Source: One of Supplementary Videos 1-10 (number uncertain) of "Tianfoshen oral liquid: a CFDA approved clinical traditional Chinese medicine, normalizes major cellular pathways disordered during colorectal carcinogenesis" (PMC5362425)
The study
The authors test Tianfoshen oral liquid (TFS), a traditional Chinese medicine made from eight herbs, on human colorectal cancer cell lines and on xenografts in nude mice, and use network analysis to look for its possible targets.

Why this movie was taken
It belongs to a set of growth recordings of DLD-1, HT-29, LS174T, SW480 (colorectal cancer) and NCM460 (colonic epithelial) cells, each filmed with and without TFS (2.63 mg/ml for the cancer lines, 10.5 mg/ml for NCM460). Nothing in the frames says which line this is or whether TFS was added, so both are unsure. Cells sit in a 96-well plate in an IncuCyte ZOOM live imager. Single panel, phase contrast, no fluorescent marker: grey levels show cell outlines only. One image per hour; the printed clock runs from day 0, 0:00 to day 2, 0:00. Scale bar 500 µm; field 2.40 x 1.80 mm.

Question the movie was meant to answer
How do the number, shape and area covered by the cells in this well change, if at all, over 48 h?

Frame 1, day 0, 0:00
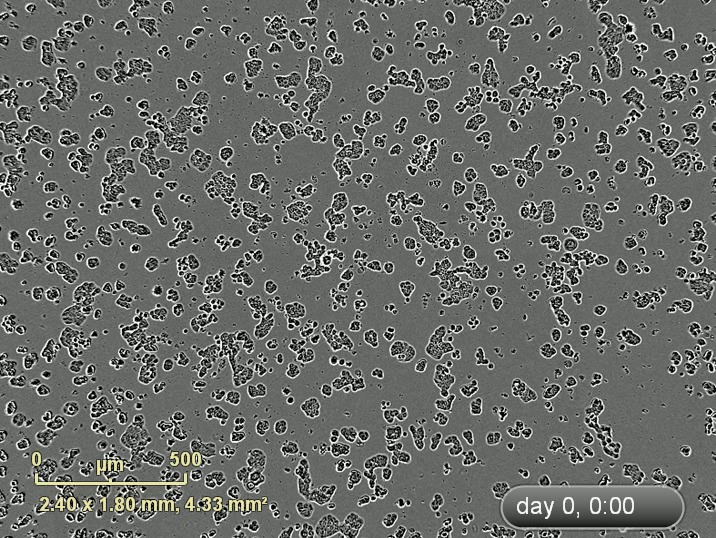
These are human colonic epithelial cells, probably a colorectal cancer line, growing on the floor of a plastic well. In culture, such cells grip the surface through integrins and bind one another through E-cadherin junctions, so those that keep junctions tend to grow as islands: division adds cells, the actin cytoskeleton spreads the margins, and neighbouring islands merge. The 48 h recording asks whether that expansion proceeds, stalls or reverses. TFS, if present, could slow division, weaken adhesion or kill cells, but neither line nor treatment is known, so the frame cannot be assigned to either arm.

At the start the population is sparse and mostly clustered, with cells covering perhaps a quarter to a third of the surface. Single cells and pairs, roughly 15-30 µm across, lie among compact groups of a few cells and irregular islands about 100-200 µm long. Some islands already look flattened and cohesive, with smooth margins and faint internal boundaries, which suggests established attachment. Many smaller groups remain lumpy with bright phase rims, as expected of thick, poorly spread cells. The cells may have been seeded as clumps or grown into them. Particles much smaller than a cell are probably debris or fragments from dead cells, and one frame cannot show whether death is continuing. Ample free surface remains for growth.

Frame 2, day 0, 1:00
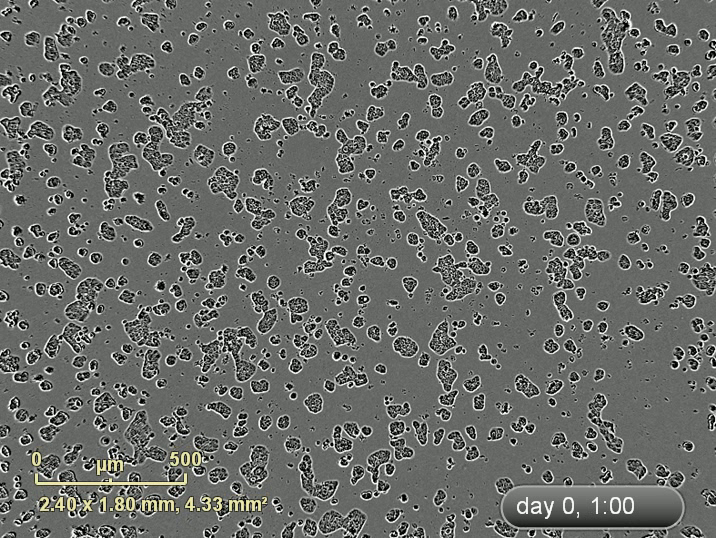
Over this first hour the cells mainly reorganise within their clusters, with no clear gain in cell number or covered area. Nearly every group can still be found in its original place, but several lumpy clusters now have smoother, more continuous outlines. In the lower left, one large island has absorbed the rounded cell at its tip into a single tapered margin, and nearby knobbly groups have become more even.

This speed fits cells enlarging their mutual contacts and flattening slightly: in other epithelial cultures, cadherin junctions and cortical actomyosin tension pull clustered cells into compact islands within an hour or so, much faster than a division cycle. That is probably what is happening here, though a small focus change could soften some outlines too. Many single cells remain round and bright-rimmed, so spreading is uneven. Small particles persist without an obvious wave of new fragments, and nothing yet points to or against TFS.

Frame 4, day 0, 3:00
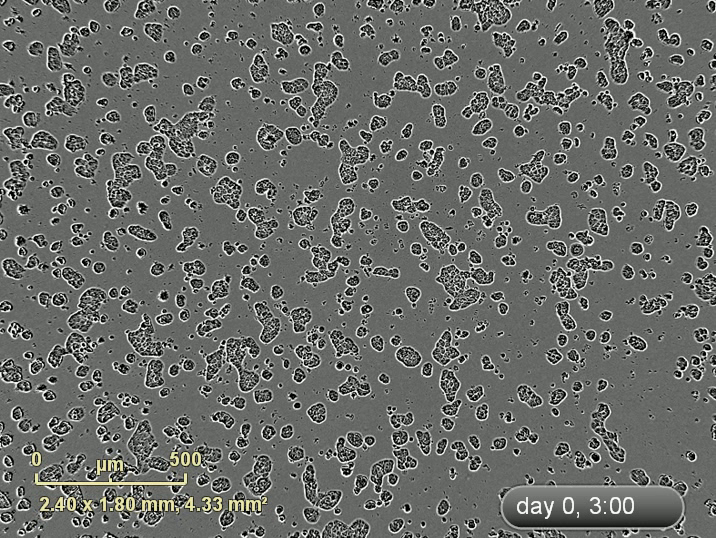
The cells are still rearranging their contacts rather than expanding as a population: neighbouring groups join and round off, while cell number and covered area show no clear gain. Toward the lower left, a knobbly group first touches the elongated group beside it, then by 3:00 shares one smooth outline with it. Nearby, an island and its neighbour become linked by a narrow bridge that persists over the last hour. Right of centre, another lumpy cluster draws out into a smoother, elongated island.

This order, contact first and smoothing afterwards, fits membrane protrusions finding a neighbour, cadherin junctions widening, and cortical tension then evening the margin. That supports adhesion-driven compaction and makes focus alone a weaker explanation, though phase contrast cannot show the junctions. Merging is not universal: the large central island opens clefts between its lobes. Many single cells stay round, and no burst of fragmentation appears. Two hours is too short to judge proliferation or any TFS effect.

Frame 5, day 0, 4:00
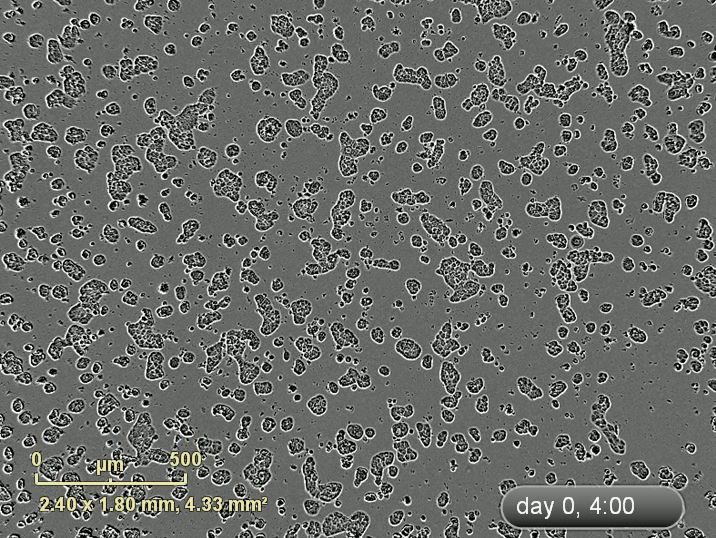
The cells are still remodelling contacts within mostly established groups, more subtly than in the preceding hours and again with no clear rise in number or covered area. The narrow bridge between two lower-left islands persists into a third frame and looks slightly broader, so this contact is more than a passing touch; cadherin junctions are probably reinforcing it, though phase contrast cannot show them. Near these islands, a small rounded cell becomes elongated with a tapered end, perhaps through protrusion or by joining an adjacent particle.

Cohesion remains uneven. The branched island to their right keeps a narrow neck between its lobes instead of rounding into one mass, probably because substrate adhesion resists cortical tension. Most single cells remain compact and bright-rimmed, so general spreading has not started. There is no obvious burst of fragments or widespread detachment, and at four hours this still cannot distinguish treated from untreated cells.

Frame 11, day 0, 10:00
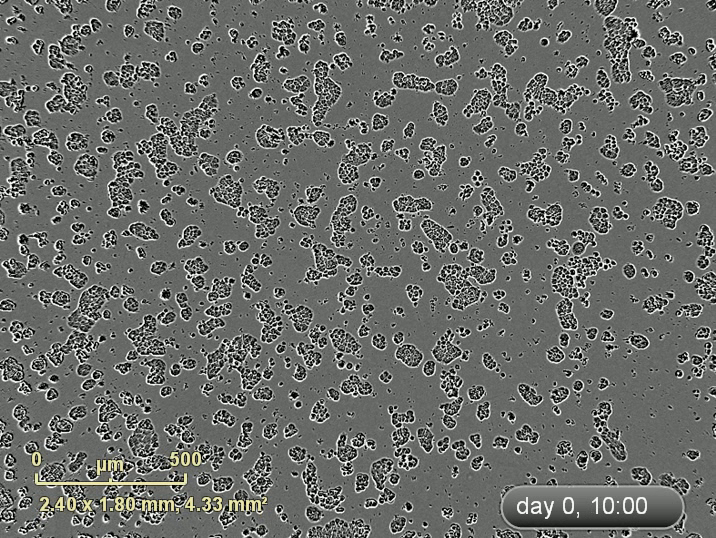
Many cells now stand out individually inside their clusters, partly reversing the smoothing of the first hours. From about 7:00, islands with even margins become cobbled: bright-rimmed knobs appear and outlines turn scalloped, clearly in the lower-left islands and the branched group right of centre, and in many small groups by 10:00. Two processes would give this: cells rounding up against their junctions, or division adding daughters that stay packed together. Blebbing in early apoptosis cannot be resolved at this scale. Smooth islands persist beside cobbled ones, so focus drift is unlikely to be the whole cause.

Cobbling alone is not a sign of damage: in another well of this study whose cells start out looking the same, islands cobble over the same hours while covered area rises by about 15%. Here the gain is much smaller, roughly 4%, so what sets this well apart is weak expansion. Free particles also rise by about a third, so some cells may be shedding fragments.

Merging has not stopped: one lower-left island joins its neighbour around 6:00 and stays fused, and an upper elongated island links end to end with another. Weak expansion would suit TFS stress but does not establish it.

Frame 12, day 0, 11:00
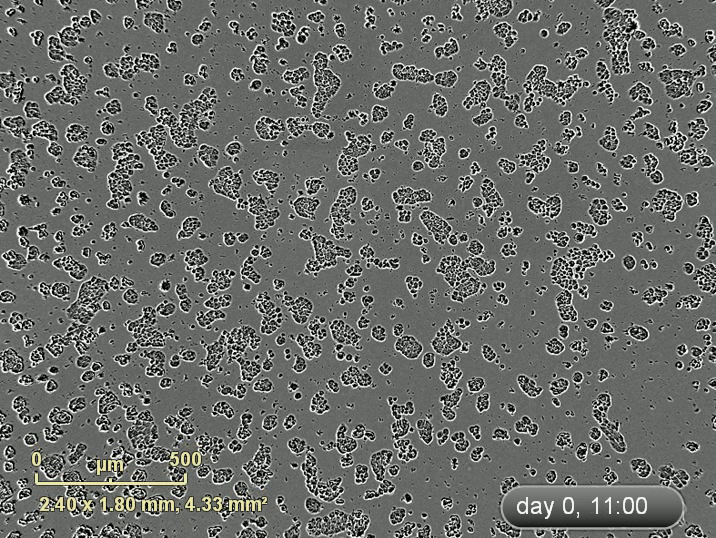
The cells become still more distinct within their clusters, extending the change that began around 7:00, while covered area does not change over this hour. In the large lobed island left of the field's centre, toward the bottom, cells that were still partly merged at 10:00 now stand out as separate bright-rimmed knobs, and a cleft opens between the main mass and its elongated side lobe. The lower half of the long two-part island farther left also becomes more cobbled, while its upper half stays comparatively even.

This patchiness within one island argues against focus as the sole cause. Cells are probably losing lateral contact area as junctions weaken or cortical tension rises, or they are dividing into daughters that remain packed; enough adhesion remains to hold most groups in place. Apoptotic blebbing remains possible: free particles keep creeping up without a sudden surge. Because an expanding well of similar cells cobbles at the same time, the texture does not by itself point to TFS.

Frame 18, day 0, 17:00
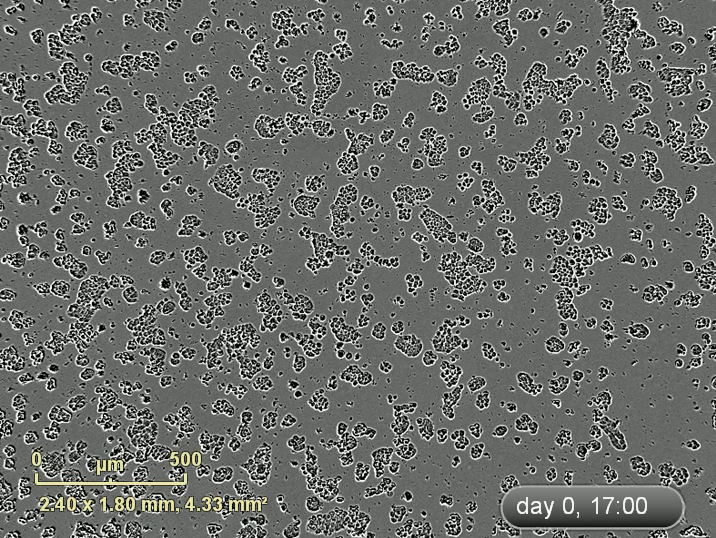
The cells continue to stand out within their clusters, and this now reaches islands that had stayed smooth, while covered area grows only slowly, by about 3% over these six hours. The upper half of the long lower-left island, comparatively even at 11:00, gradually becomes finely knobbed inside a fairly continuous outer margin, and the large island just right of centre also becomes cobbled. The change builds over hours without a sudden step, as expected from progressive loss of lateral contact or from divisions spread over time. A few compact islands keep even outlines, so cells still differ in their response.

Most clusters remain in place, so enough adhesion persists to avoid widespread detachment. Cells rounded for mitosis itself would last only about an hour, but daughters that stay compact would persist as knobs, so division cannot be excluded. A similar-looking well of this study cobbles as strongly while its covered area rises about 14% over the same hours. Slow expansion, with free particles still creeping up, therefore separates this well from good growth better than texture does. That would suit TFS stress, or slow growth balanced by some loss.

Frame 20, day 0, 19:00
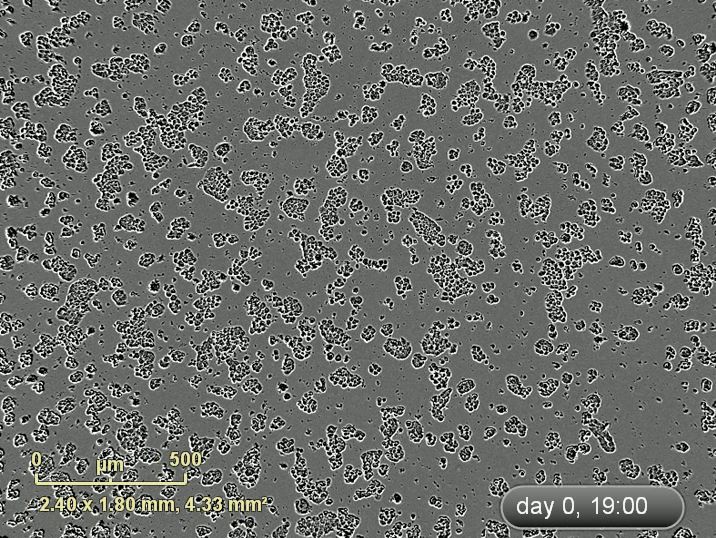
The cells have largely settled into the cobbled state, and over these two hours they neither respread nor let go. Groups keep their arrangement relative to one another, and the shift they all share at 19:00 is stage movement rather than migration. Covered area edges up by barely 1%, in line with the slow rise of the preceding hours.

The long lower-left island keeps a fairly continuous outer margin around its finely knobbed upper half: its cells stand out individually but remain joined. This suggests that some cadherin and integrin adhesion persists, probably against sustained cortical tension.

No sudden wave of fragments or detachment appears, although free particles are more numerous than in the first hours, and most of the few dark, compact bodies, perhaps dead cells, were already present. Lasting cobbles do not rule out division, because daughters that stay packed would look the same. None of this establishes TFS treatment.

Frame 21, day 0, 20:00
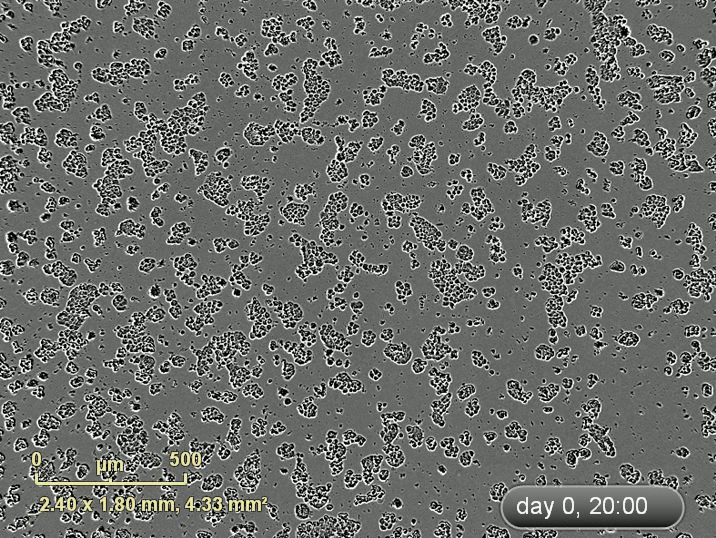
The cells hold their cobbled state for another hour, with no clear respreading, detachment or change in covered area. The long lower-left island keeps its continuous margin and its narrow contact with the cluster below it, and the large lobed island to its right keeps its side lobe, so the remaining adhesion is stable against whatever tension rounds the cells.

What carries more weight now is the elapsed time. Steps too small to see from hour to hour have added up: cells and clusters cover about 13% more surface than at the start. In another well of this study with similar-looking cells, cover has risen by about 45% by the same hour. Expansion here is therefore present but weak, which suggests that division is slow, that loss offsets it, or that daughters stay packed in thickened clusters where phase contrast cannot count them. Free particles have roughly doubled since the start, so loss of some cells is plausible, although no sudden burst marks large-scale death. Slowed growth under TFS remains possible but unproven.

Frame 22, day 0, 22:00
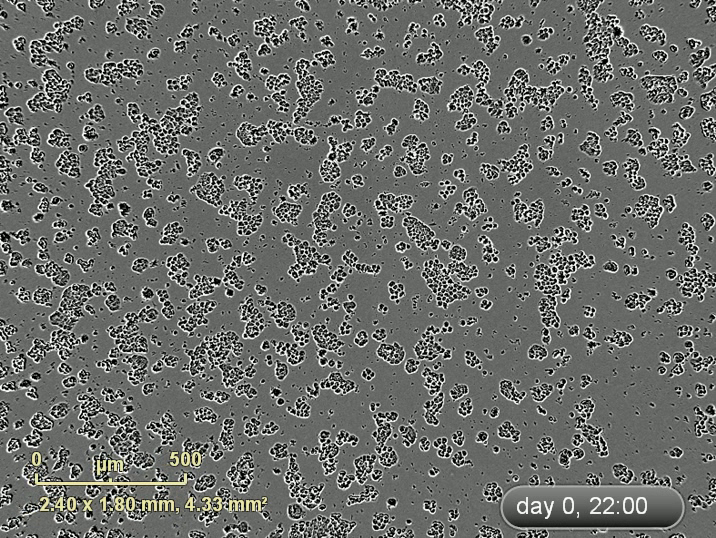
The cells remain in a near standstill: over two more hours they stay rounded and cobbled within their clusters, with no clear respreading, loss or gain in covered area. Once the shift shared by the whole field is set aside as stage movement, the groups keep their shapes and spacing. The long lower-left island still abuts the cluster below it, and the lobed island to its right keeps its side lobe. Small differences in how sharply individual cells stand out are no larger than the flicker between neighbouring frames.

Such stable outlines suggest little migration or protrusive activity, with residual adhesion still holding the clusters. Being in place does not prove that cells are viable, because phase contrast cannot separate quiet living cells from dying cells that stay attached. The dark, compact bodies also persist beside their neighbours without an obvious increase in number. The pause therefore fits arrested growth, hidden turnover or slow growth, with or without TFS.

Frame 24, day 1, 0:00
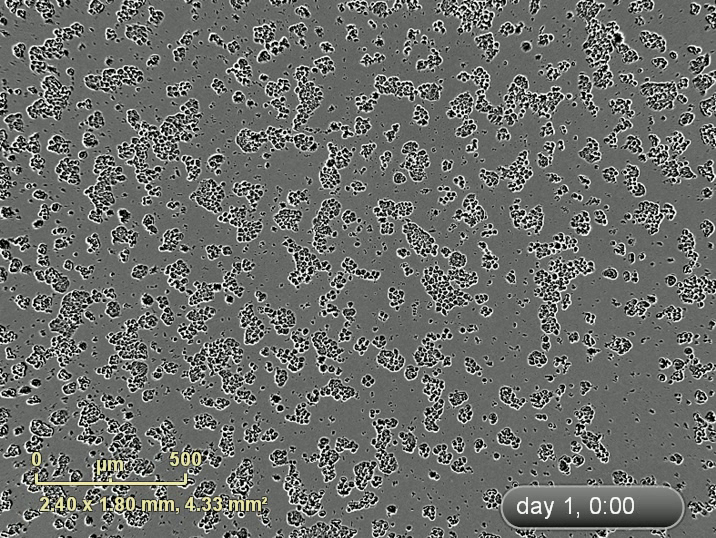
The cells pass the 24 h midpoint still cobbled and attached: over these two hours they neither respread, detach nor add more than about 1% to the covered area, and the clusters keep their outlines once the small shift shared by the whole field is set aside. The long lower-left island still meets the cluster below it, the lobed island to its right keeps its gaps, and the dark, compact bodies stay beside the same neighbours.

What this adds is duration. Over the full day covered area has grown by only about 13%, against more than 50% in a similar-looking well of this study, so growth is slow rather than absent, with little protrusion onto the free surface nearby. Loss runs alongside it: free particles have more than doubled since 0:00, and dark, compact bodies in the field have risen from about three to about nine. Some cells have probably died, one by one and without a synchronous wave, although precipitate could supply some of the particles. Slow gain set against slow loss would suit TFS treatment but does not prove it.

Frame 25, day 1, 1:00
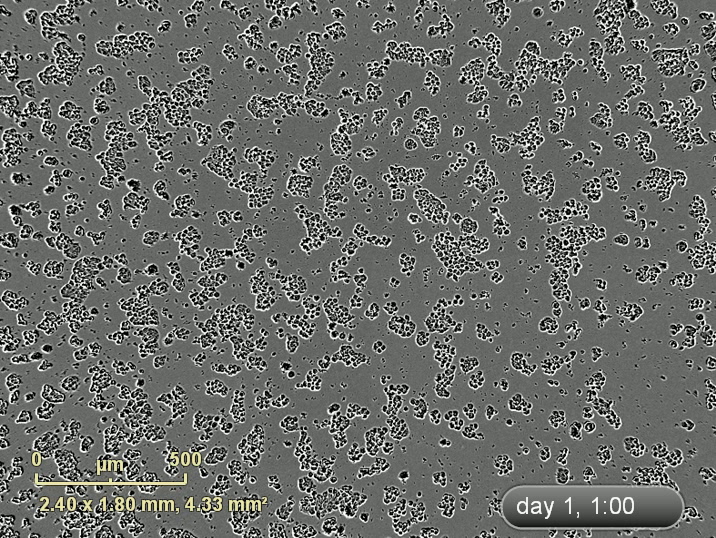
The cells stay cobbled and attached for another hour, with no clear respreading or detachment and no gain in covered area that can be told from flicker. The whole field jumps by about 120 µm, but neighbouring groups keep their shapes and spacing. This is repositioning of the plate, not migration, and cells entering or leaving at the edges do not count as growth or loss.

Toward the right, the V-shaped cluster keeps its notch and the long island below it keeps its branches and narrow lower end. A few loose particles nearby seem to shift relative to these clusters, as free debris would, while the clusters hold their places. That probably means residual integrin and cadherin adhesion still anchors them, although settled clumps could also stay put. Attachment does not show viability, and one hour at this slow pace does not help decide whether TFS is present.

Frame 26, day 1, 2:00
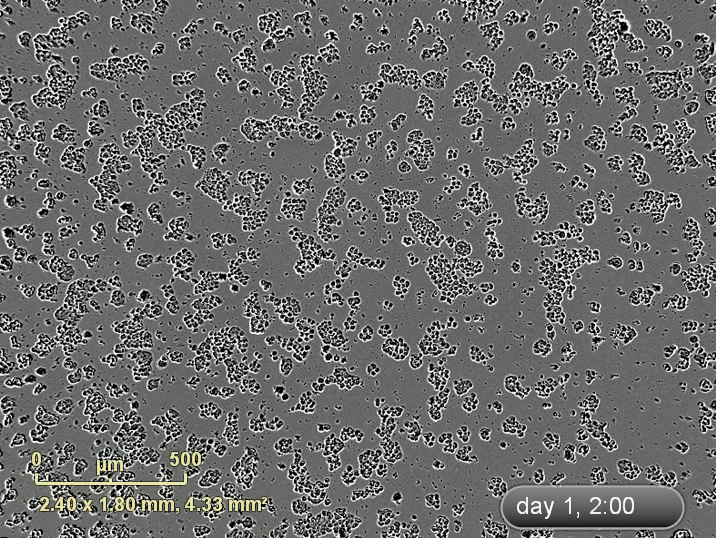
The cells hold their cobbled state for another hour, with no respreading and at most a slight gain in covered area. Once the shift shared by the whole field (plate repositioning again) is set aside, the V-shaped cluster keeps its notch, the long branched island below it keeps its arms and narrow lower end, and even pairs and small groups beside them keep their spacing. Clusters surviving two successive plate movements in place are probably still anchored by residual integrin adhesion, although settled clumps might also stay put.

The one local change is in the triangular cluster above the V-shaped one. Cells at its lower edge, still part of the main mass an hour earlier, are now drawn out into a short chain on a thin neck, pointing at a knob on the upper left arm of the V-shaped cluster across a narrow gap. These cells may be reaching toward their neighbours, or being pulled loose from their own cluster; one frame cannot tell. Free particles do not rise over the hour, and TFS treatment remains undecided.

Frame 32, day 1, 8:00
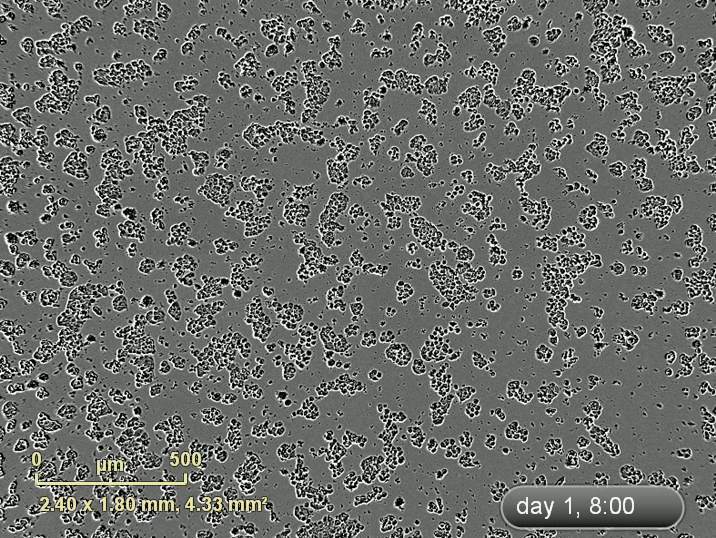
The cells are still making new contacts: at 3:00 the chain drawn out from the triangular cluster meets the arm of the V-shaped cluster below it, and the two stay bridged through 8:00. The bridge is only about a cell wide and neither cluster rounds into the other, so the cells probably form junctions there without enough contraction or spreading to widen them. Loss of contact is therefore a poor explanation for the thin neck.

A minority of small groups also pull together, while the large islands stay cobbled. In the lower left, a small knobbly group beside the large islands becomes a smoother, diamond-shaped unit by about 5:00 and keeps that outline to 8:00. Smoothing that lasts several frames, beside neighbours that stay knobbed, points to local remodelling more than focus, probably cadherin contacts widening under cortical tension.

Such remodelling suggests that some cells are contractile and alive. Covered area rises by about 4% over these six hours, so slow expansion continues without broad respreading. Free particles have nearly levelled off, and treatment remains undecided.

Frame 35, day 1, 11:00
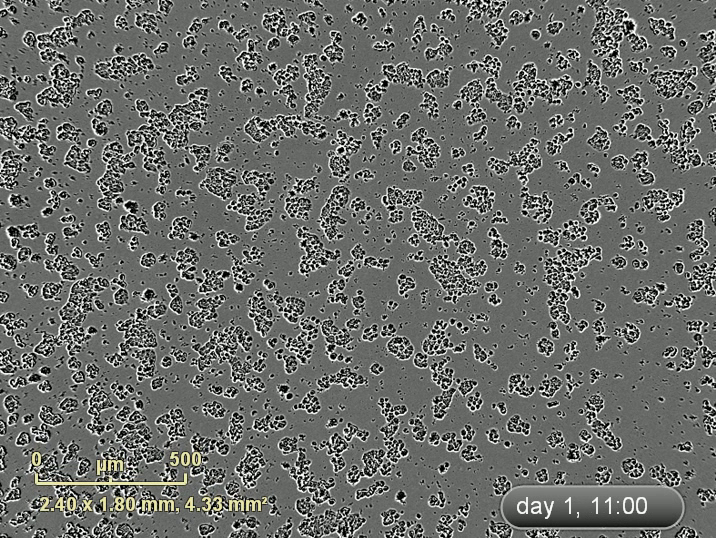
The cells mostly hold the cobbled, attached state over these three hours, with no broad respreading or detachment and a gain of only about 1% in covered area. The diamond-shaped group in the lower left keeps its compact outline, so its earlier contraction has now lasted about six hours, and its widened contacts are probably stable. It does not spread outward or recruit the groups around it, and the two-part island nearby keeps the boundary between its upper and lower halves.

Other islands do not follow it: the elongated one near the upper left edge stays as knobbed as before, and the narrow bridge between the triangular and V-shaped clusters persists without widening. Local pulling together has therefore not become general: cortical tension and residual adhesion probably remain near balance, with little protrusion onto the free surface. At 35 h covered area is about a fifth above its starting value, whereas a similar-looking well of this study has gained more than 80%. Slow division, division offset by loss, and some clusters dying in place all remain possible, and TFS cannot be inferred from this alone.

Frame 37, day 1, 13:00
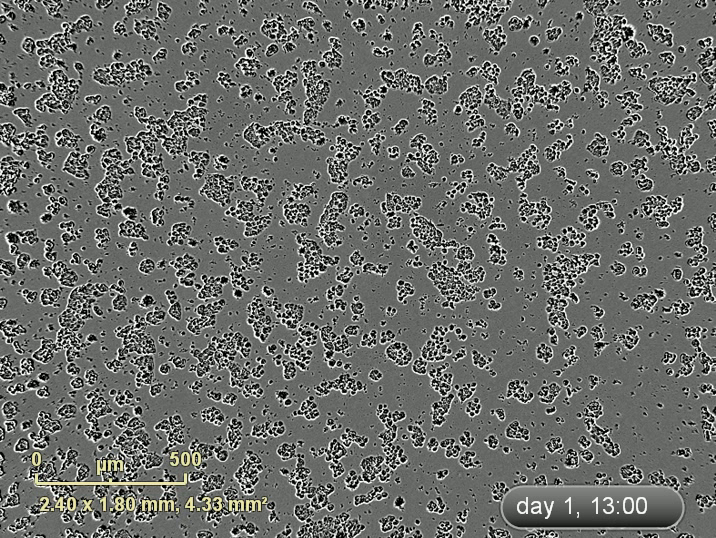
The cells keep the cobbled, attached state for another two hours, with no clear respreading or detachment and a gain in covered area of only about 1% once the small shift shared by the whole field is set aside. In the lower left, the diamond-shaped group still has its compact outline and touches the short chain of cells above its tip without taking it in. Its contraction has therefore neither relaxed nor spread, which fits a stable, locally held set of junctions. The two-part island beside it keeps its boundary, and the lobed island to the right keeps its internal gaps.

The elongated island near the upper left edge also keeps its knobbed outline. The dark, compact bodies remain beside the same clusters, and free particles stay at the level reached a day into the recording. At 37 h this fits slow growth, hidden turnover or some attached clusters dying, and cannot reveal whether TFS is present.

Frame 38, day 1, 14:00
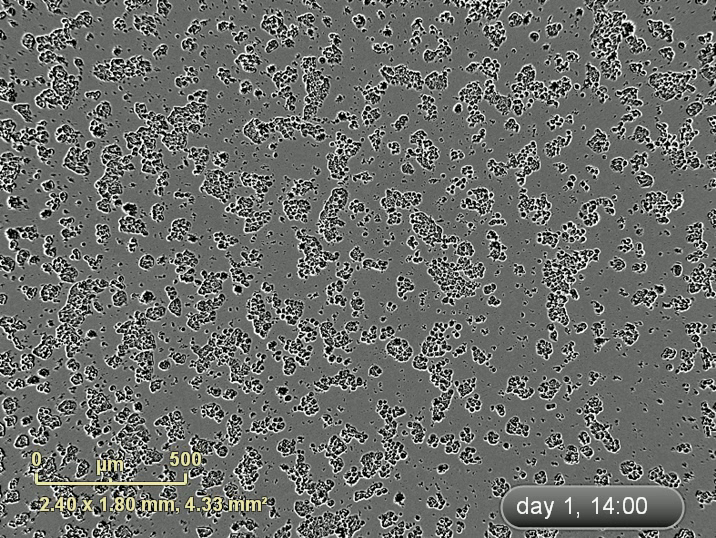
The cells show no clear change over this hour: they stay cobbled and attached within their clusters, with no visible respreading or detachment and no gain in covered area beyond flicker once a slight shift shared by the whole field is set aside. The two-part island in the lower left keeps its internal boundary and its contact with the cluster below, and the lobed island to its right keeps its gaps, so residual adhesion is probably still balancing cortical tension.

The diamond-shaped group keeps its compact outline, and its upper tip still meets the short chain of cells without the two rounding into one mass. The bridge between the triangular and V-shaped clusters behaves the same way, narrow since it formed. New contacts can therefore form but do not widen as they did in the first hours, which suggests that contact alone no longer drives junction widening here. Whether that reflects low contractility, weak junctions or dying cells cannot be told from outlines, and TFS treatment remains undecided.

